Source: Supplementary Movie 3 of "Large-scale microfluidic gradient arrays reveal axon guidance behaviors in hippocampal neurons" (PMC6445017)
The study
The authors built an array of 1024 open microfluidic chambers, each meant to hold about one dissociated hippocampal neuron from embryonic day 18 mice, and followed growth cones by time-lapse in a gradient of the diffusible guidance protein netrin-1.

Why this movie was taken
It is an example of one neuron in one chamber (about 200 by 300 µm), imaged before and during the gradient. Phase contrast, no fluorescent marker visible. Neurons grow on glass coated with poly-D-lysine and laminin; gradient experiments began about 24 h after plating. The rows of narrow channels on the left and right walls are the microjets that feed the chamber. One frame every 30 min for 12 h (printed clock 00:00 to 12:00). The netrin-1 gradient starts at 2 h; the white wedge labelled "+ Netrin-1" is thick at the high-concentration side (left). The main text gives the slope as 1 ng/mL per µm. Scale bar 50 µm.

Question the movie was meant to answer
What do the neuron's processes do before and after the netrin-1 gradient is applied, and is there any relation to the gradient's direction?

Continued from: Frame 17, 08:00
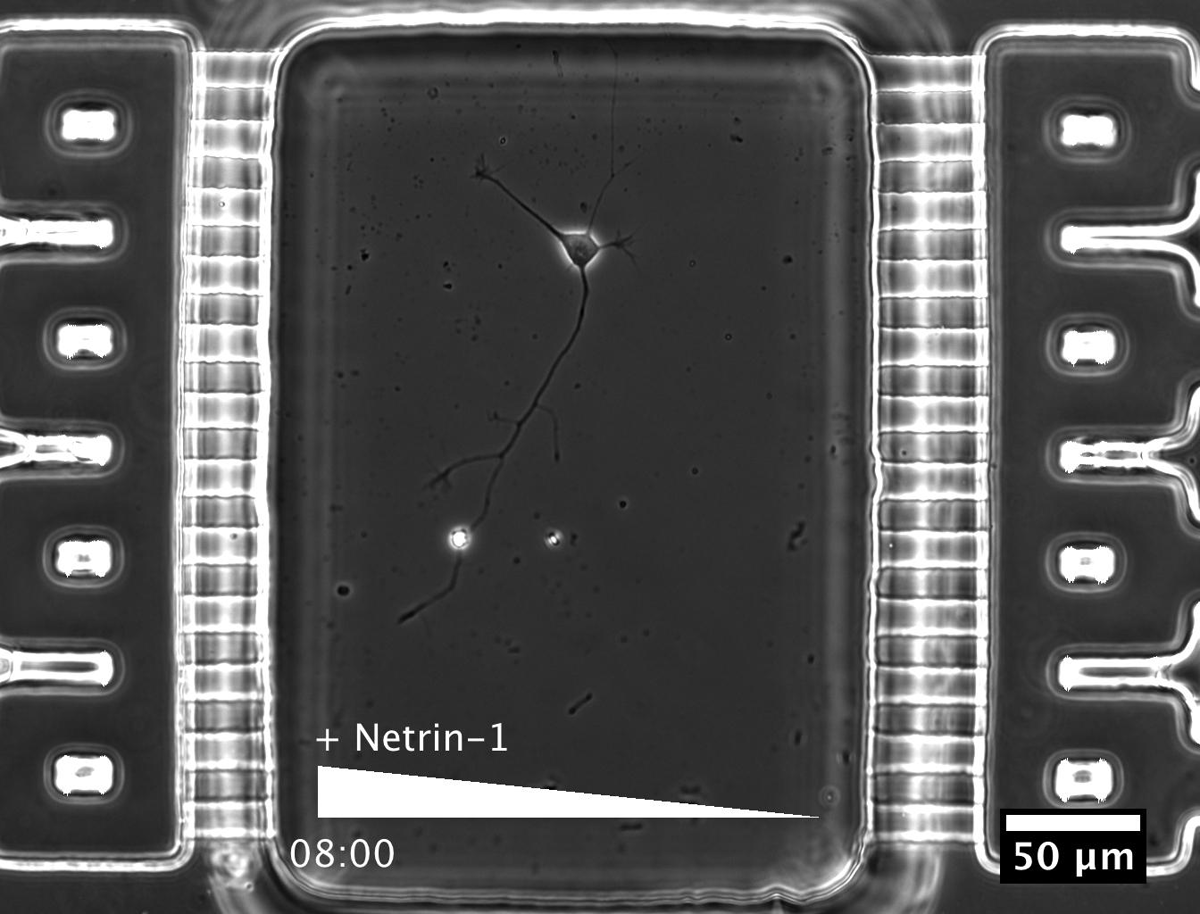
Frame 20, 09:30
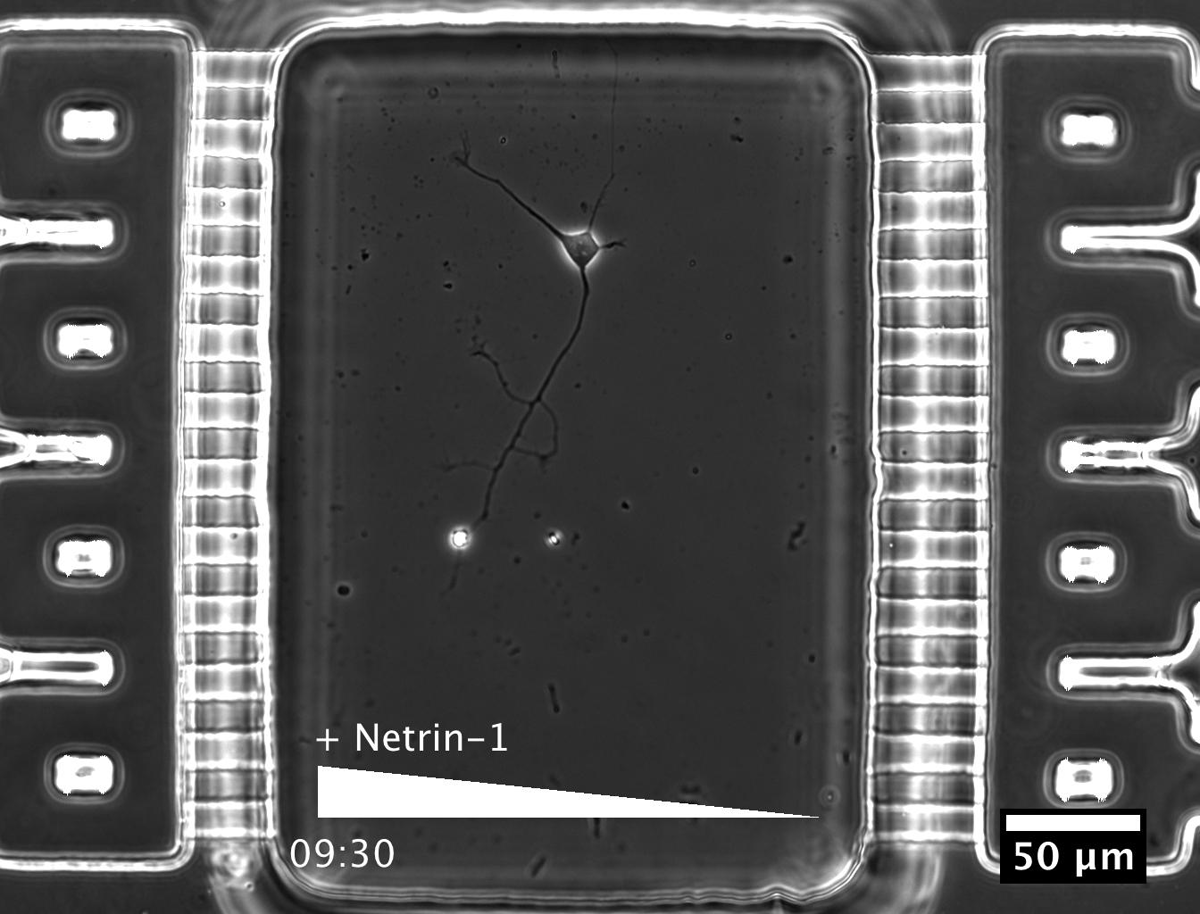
The neuron now abandons the tip turn seen at 08:00 and moves its growth to mid-shaft branches. The downward process's tip pulls back about 20 µm between 08:00 and 09:00, leaving a thin remnant past the bright body. The lower branch toward the source stays near 33 µm at 08:30, then thins and loses about a third of its length. That turn was therefore exploratory, not lasting guidance.

A twig on the mid-shaft meanwhile becomes a branch of roughly 30 µm with a splayed growth cone, heading up-gradient but also back toward soma level. The older down-gradient branch, which I had described as fading, thickens, and by 09:30 it curls back leftward to its own shaft. Both headings fit DCC attraction, although adhesion to the shaft could explain the curl. Actin and membrane supply probably shifted from the tip to these sites.

The upper-left process gains about 17 µm by 08:30, with a second splayed swelling behind its tip, then partly retracts and splays, while the rightward stub shrinks and re-forms. Up-gradient growth appears repeatedly, but individual extensions often fail to stabilise.

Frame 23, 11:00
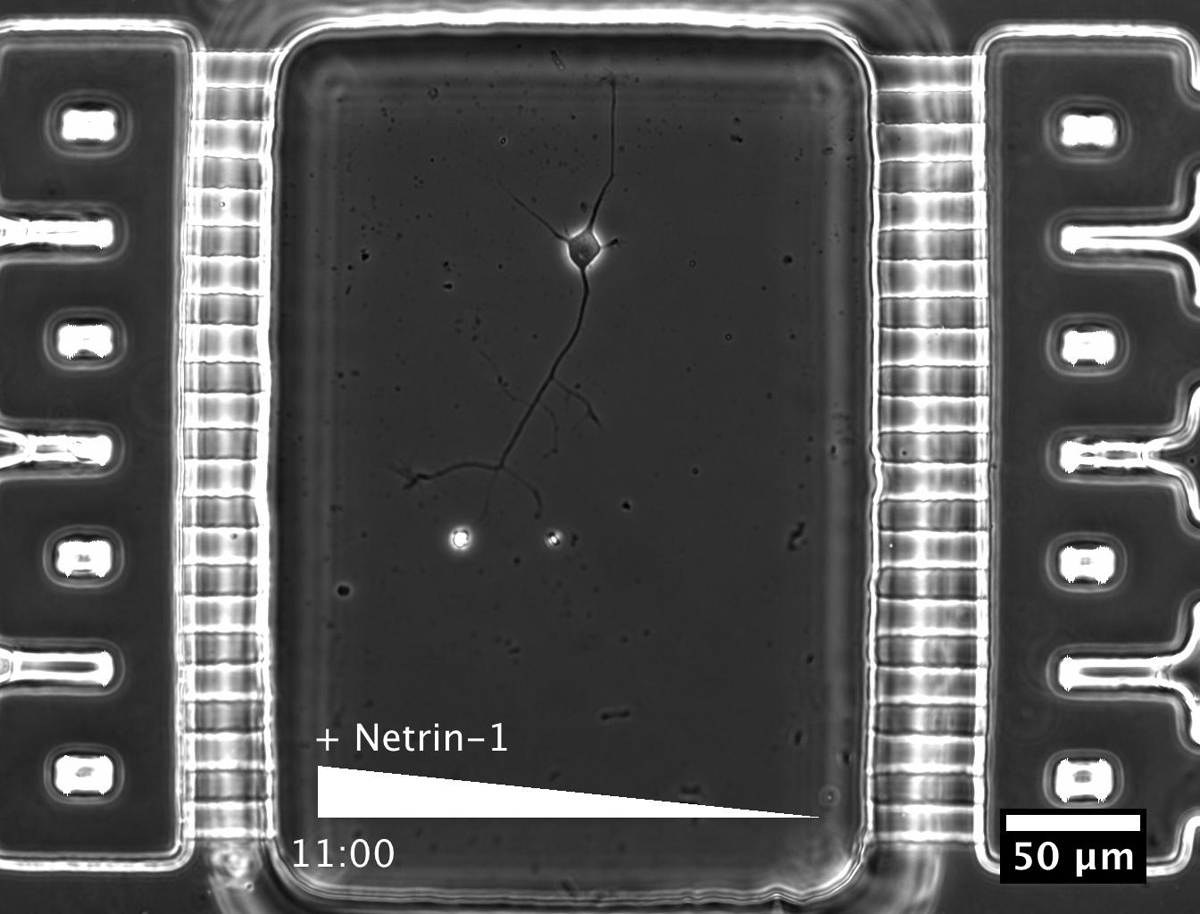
The neuron shifts growth again, first into the mid-shaft up-gradient branch and then into the lower branch toward the netrin-1 source. The mid-shaft branch extends from about 33 to 46 µm by 10:00, still heading up-gradient and back toward soma level, then retracts about 12 µm by 10:30 and is a thin, beaded thread by 11:00. The lower branch stalls until 10:30, when its tip splays, then lengthens from about 16 to 38 µm by 11:00 and thickens as the original tip fades to a thin remnant. It may be replacing that tip as the process's leading end, so its earlier thinning was not abandonment.

DCC attraction fits both headings, but down-gradient branches also grow: a new upper twig and another from the lower branch point each reach roughly 25 µm. Meanwhile the older down-gradient branch uncurls and thins. Branch initiation is thus not restricted to the source side; local actin protrusion, perhaps followed by microtubule invasion, probably determines which branches thicken.

The upper-left process loses about half its thick length. The forked process's stem splays at its bend at 10:30; by 11:00 a fan sits about 36 µm farther on, at the end wall, and the stem between is thick. At about 1.2 µm/min or faster, this is probably an actin wave that widened an existing thin thread.

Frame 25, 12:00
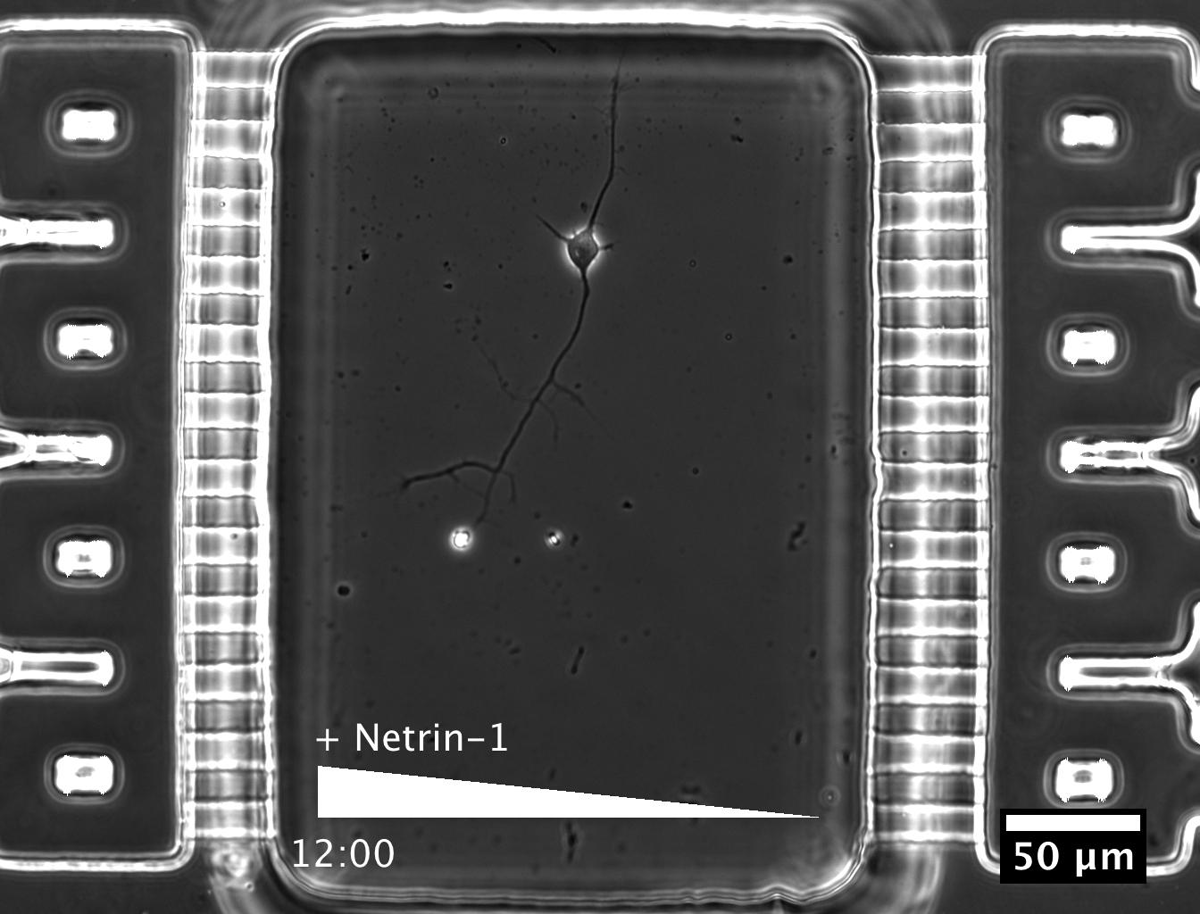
The neuron ends the movie with a bias toward the netrin-1 source in its main lower branch, but without exclusive commitment to that direction. This branch's growth cone fans out with long filopodia at 11:30, its leading edge reaching about 10 µm beyond the shaft; by 12:00 the fan has collapsed to a fine thread and the thick shaft still measures about 38 µm, so the advance was probing without net elongation. The original tip meanwhile thickens again toward the bright body, so my idea that the branch was replacing it was premature.

Down-gradient branches are just as unstable: the upper twig reaches roughly 30 µm, then thins, and the lower one shrinks to a short remnant and re-forms at about 15 µm. Microtubules probably enter these protrusions without stabilising, while the main shaft persists.

The upper-left process roughly halves, and the rightward stub extends and shrinks. The forked process's stem is at its thickest by 12:00, with fresh filopodia along its outer part, perhaps another actin wave. Several up-gradient extensions after netrin-1 began are compatible with DCC attraction, but pre-existing bends, side-to-side branching and one cell without a control cannot establish it.

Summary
This hippocampal neuron grows by competition among processes. Growth cones and branches probe with actin-rich protrusions, and only some gain a thick, probably microtubule-filled shaft. At 00:00 the longest processes ran up and upper-left. The downward stub grew before netrin-1, from about 00:30, and already headed about 36° toward the source side by 02:00. Between 02:30 and 05:00 it became dominant, probably the axon, while the rightward process collapsed to a stub that repeatedly re-extended. By 06:30 the upper-left process and free forked branch had also retracted.

The main tip turned toward the source by 08:00, then retracted by 09:00. Growth moved to side branches on both sides. A mid-shaft up-gradient branch reached about 46 µm at 10:00 but withered by 11:00, when a lower one lengthened to about 38 µm and thickened. At 12:00 that lower branch was the strongest, with no further net elongation, beside thinner down-gradient branches and a re-thickened stem of the forked process. DCC is the likely netrin-1 receptor, but no receptor was visualised.

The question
Partly. Before netrin-1 (00:00–02:00), processes extended and paused in several directions, and the downward one already curved left. Afterwards, that process sped up at an unchanged heading (28–36° toward the source until 03:30), became dominant and ended with its soma-to-branch-tip line displaced toward the source. Growth toward the source appears in the 05:00 angling, the 08:00 tip turn (about 60°, the steepest), the 10:00 mid-shaft branch and the 11:00 lower branch. The authors describe this neuron as turning toward netrin-1, and that is compatible with attraction. However, much of the main shaft's path ran across the gradient, the 08:00 turn and mid-shaft branch were lost, the source-side upper-left process shortened, and down-gradient branches formed. In the authors' two other examples, with the same gradient orientation, one neuron extends a process toward the source and the other sends its longest process down the gradient; both were already leaning that way before 02:00. Without a no-gradient or reversed-gradient comparison, causation is unresolved.

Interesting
First, splayed swellings ran out along shafts: on the upper-left process from 23 to about 71 µm (01:30–02:00), then from its base to 46 µm and the end wall (02:00–03:00), and along the forked stem by 36 µm (10:30–11:00). The implied 1.2–1.6 µm/min is close to hippocampal actin waves, which move at 2–3 µm/min and transiently widen the shaft (PMC4805541); reports disagree on whether they speed growth (PMC5741660), and here shafts often thinned again. Fairly confident they are waves, not that they cause growth or branching; image LifeAct and a microtubule plus-end marker every minute.

Second, a short process overtook longer ones while others withdrew on both sides of the gradient. This could be axon selection by competition or inhibition. Fairly confident about the reversal, less about its cause; follow axon markers, sever the dominant process by laser, and repeat without netrin-1.

Third, the forked process's stem thinned to a fine thread still reaching the end wall (07:00, 09:30), then thickened along the same path by 11:00–12:00. The thread never left, so this is refilling of a retained process rather than regrowth; keeping such threads may let a neuron re-use an abandoned process quickly. The thickening is clear, its purpose speculative; label membrane and microtubules, then cut the thread and see whether the next wave still follows the path.

